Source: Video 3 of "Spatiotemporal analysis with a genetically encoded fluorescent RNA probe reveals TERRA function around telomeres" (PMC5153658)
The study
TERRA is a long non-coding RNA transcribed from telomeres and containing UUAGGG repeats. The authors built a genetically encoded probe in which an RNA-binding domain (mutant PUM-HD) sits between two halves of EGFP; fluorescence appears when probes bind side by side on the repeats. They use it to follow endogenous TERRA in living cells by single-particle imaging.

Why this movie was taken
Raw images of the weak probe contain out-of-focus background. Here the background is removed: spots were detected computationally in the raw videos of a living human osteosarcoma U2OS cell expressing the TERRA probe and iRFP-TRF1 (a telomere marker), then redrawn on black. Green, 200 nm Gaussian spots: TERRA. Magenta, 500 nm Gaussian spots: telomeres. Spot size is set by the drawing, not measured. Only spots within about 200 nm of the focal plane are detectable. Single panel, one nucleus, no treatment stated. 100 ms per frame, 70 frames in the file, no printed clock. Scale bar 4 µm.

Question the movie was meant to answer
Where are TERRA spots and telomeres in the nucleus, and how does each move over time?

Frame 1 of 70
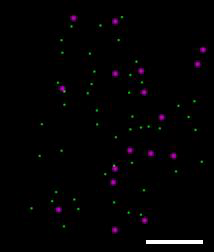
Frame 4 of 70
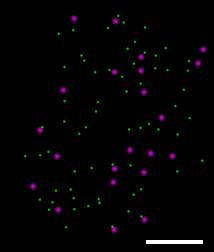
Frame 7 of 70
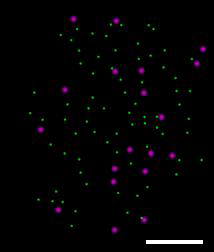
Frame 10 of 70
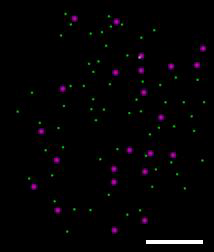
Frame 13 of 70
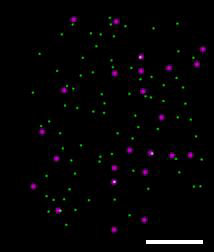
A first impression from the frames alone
A recurrent TERRA cluster with no detected telomere. Seen: from one to about four TERRA particles recur within a patch about 1 µm across in most displayed frames. From frame 36 on at least one is nearly always within a few tenths of a micrometre of the same place, often as a close pair (frames 48, 51-54, 64, 68). No telomere is detected there. Inference: this exceeds a uniform scatter of some 60 spots and could be a retention site: an out-of-focus telomere, an internal repeat, extrachromosomal telomeric DNA of the kind ALT cells carry, a nuclear body, or a self-associated TERRA focus. The notes treat off-telomere RNA as mostly released.

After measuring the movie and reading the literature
Telomere-RNA probe patch away from visible telomeres
In one nucleus, one patch keeps showing moving spots of a telomere-RNA probe although no telomere is visible there; a faint glowing area lies under it, the paper's own summed map already plots it, and whether all of it is really telomere RNA is untested.

What could not be tested comes first: there is no second nucleus, Z-stack, nuclear-body marker or TERRA FISH for this cell, so everything below is one patch in one nucleus over 7 seconds.

The reader's observation holds. The patch left of the nuclear centre has the highest 0.5-µm spot count of the nucleus (89 against a median of 15, though two other places reach 85–86), is occupied within 9 px in 67 of 70 frames and holds two or more spots in 42. No telomere is detected within 20 px; the nearest is about 2.5 µm away, or some 15% more if the other movies' scale bars are right. The 'close pair' is only the width of the patch.

Whether this exceeds chance is less clear. Moving whole tracks at random matches the total count in 18–32% of runs; repeated visits by separate tracks are borderline (p 0.01–0.31). The raw movie shows why this place differs: a glow 1–1.5 µm wide, the haziest place sampled. The telomere channel is blank there, while the same filter finds eight faint telomeres elsewhere.

The glow is also the main rival. Spot density follows haze (rho 0.43). A straight-line fit to haze leaves an excess (95 against 57); a quadratic fit leaves none (105). A noise surrogate explains nearly half of the detections at a medium threshold but few at a strict one (0.22 of 1.57 per frame); only noise too strong for the rest of the nucleus explains most of them. I favour a real accumulation of probe-positive particles plus some over-detection, at about 55%.

'Retention site' is not shown. The spots move as much as other nuclear TERRA without a plateau, unlike five stationary hotspots, and the authors colour them mostly mobile. That the glow is TERRA is also untested: in the one fixed cell of Fig 1d, an extended probe patch in the nucleus has no matching TERRA-oligo signal.

The source paper already plots this focus in Fig 2b and Fig 3b, but discusses only foci within 2 µm of telomeres. The nearest outside work describes compact TERRA clusters that meet telomeres transiently (PMC6152429), and mostly non-telomeric TERRA (PMC11168465). What is left is an unremarked haze holding mobile spots in one cell: real as an observation, modest in interest.

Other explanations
1. Haze-driven over-detection as main cause (about 30%; surely a contributor). For: density follows haze (rho 0.43); quadratic haze fit predicts 105, above the 95 seen; noise surrogate alone gives 0.92 of 2.02 detections per frame at medium and 1.77 of 2.30 at loose threshold; with noise inflated 1.5 times it gives 2.62 and, strict, 1.23 of 1.57. Against: that inflation makes too many detections over the whole nucleus (106 versus 69 real at medium); strict-threshold excess; detections 62 then 53 by half-movie while glow above ring falls about 70 to 22; brightness-normalised detector 1.13 versus 0.47 expected uniformly, which does not match for haze.
2. Probe signal or autofluorescence that is not TERRA (about 25%, overlaps the best explanation). For: in Fig 1d (1 fixed cell) the probe channel has an extended irregular nuclear patch with no matching TERRA-oligo signal; 71% of EGFP spots overlap the oligo, so 29% do not. Against: authors report no EGFP with a non-TERRA probe; oligo access could be blocked by structure (inference).
3. Chance from long tracks (about 10%). For: p up to 0.32. Against: the glow.
4. Telomere out of plane (about 10–15% as identity). Against: flat iRFP; but spots are lost beyond a few tenths of a micrometre in Z (Supp Fig 4).
5. PML body, nucleolar edge, extrachromosomal DNA, internal repeat, TERRA self-association: untestable.
6. iRFP bleed-through: disfavoured, channel blank.

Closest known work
PMC5153658 (source, opened): plots this very focus; left over is only the raw haze beneath it and its mobile, multi-track make-up.
PMC6152429 (opened, passages; nearest outside paper): TERRA-MS2 from one telomere in living AGS cells forms single particles and about 550-nm clusters that meet telomeres transiently. Same: several TERRA molecules gathered, not permanently at a telomere. Differs: compact slow clusters, other cell line and tag; here mobile spots in a wider haze.
PMC8841788 (opened, passages): dCas13 tracking of telomeric and non-telomeric TERRA foci; stronger confinement at telomeres. No extended body in passages read.
PMC11168465 (opened, passages): TERRA mostly non-telomeric, transient at telomeres. No extended body in passages read.
PMC9527253 (abstract in search only): TERRA depletion reduces ALT-associated PML bodies; bears on an untested identity.

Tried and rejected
Total count as proof of clustering: rejected (p 0.18–0.32). Close pairs as structure: rejected. Out-of-focus telomere in S2: none, while the same filter finds all eight faint telomeres tested. Confinement by MSD: no plateau. Spot continuity as proof of dwell: nearest-spot distance grows from 0.20 µm at 1 frame to 0.49 at 20, as in comparison regions, so nothing special. Haze as complete explanation: not rejected outright, since the quadratic fit allows it. Zero-lag S3–S1 comparison was wrong: S3 frame t best matches S1 frame t-10. The surrogate's smoothed haze contains blurred real spots, which favours the haze rival.

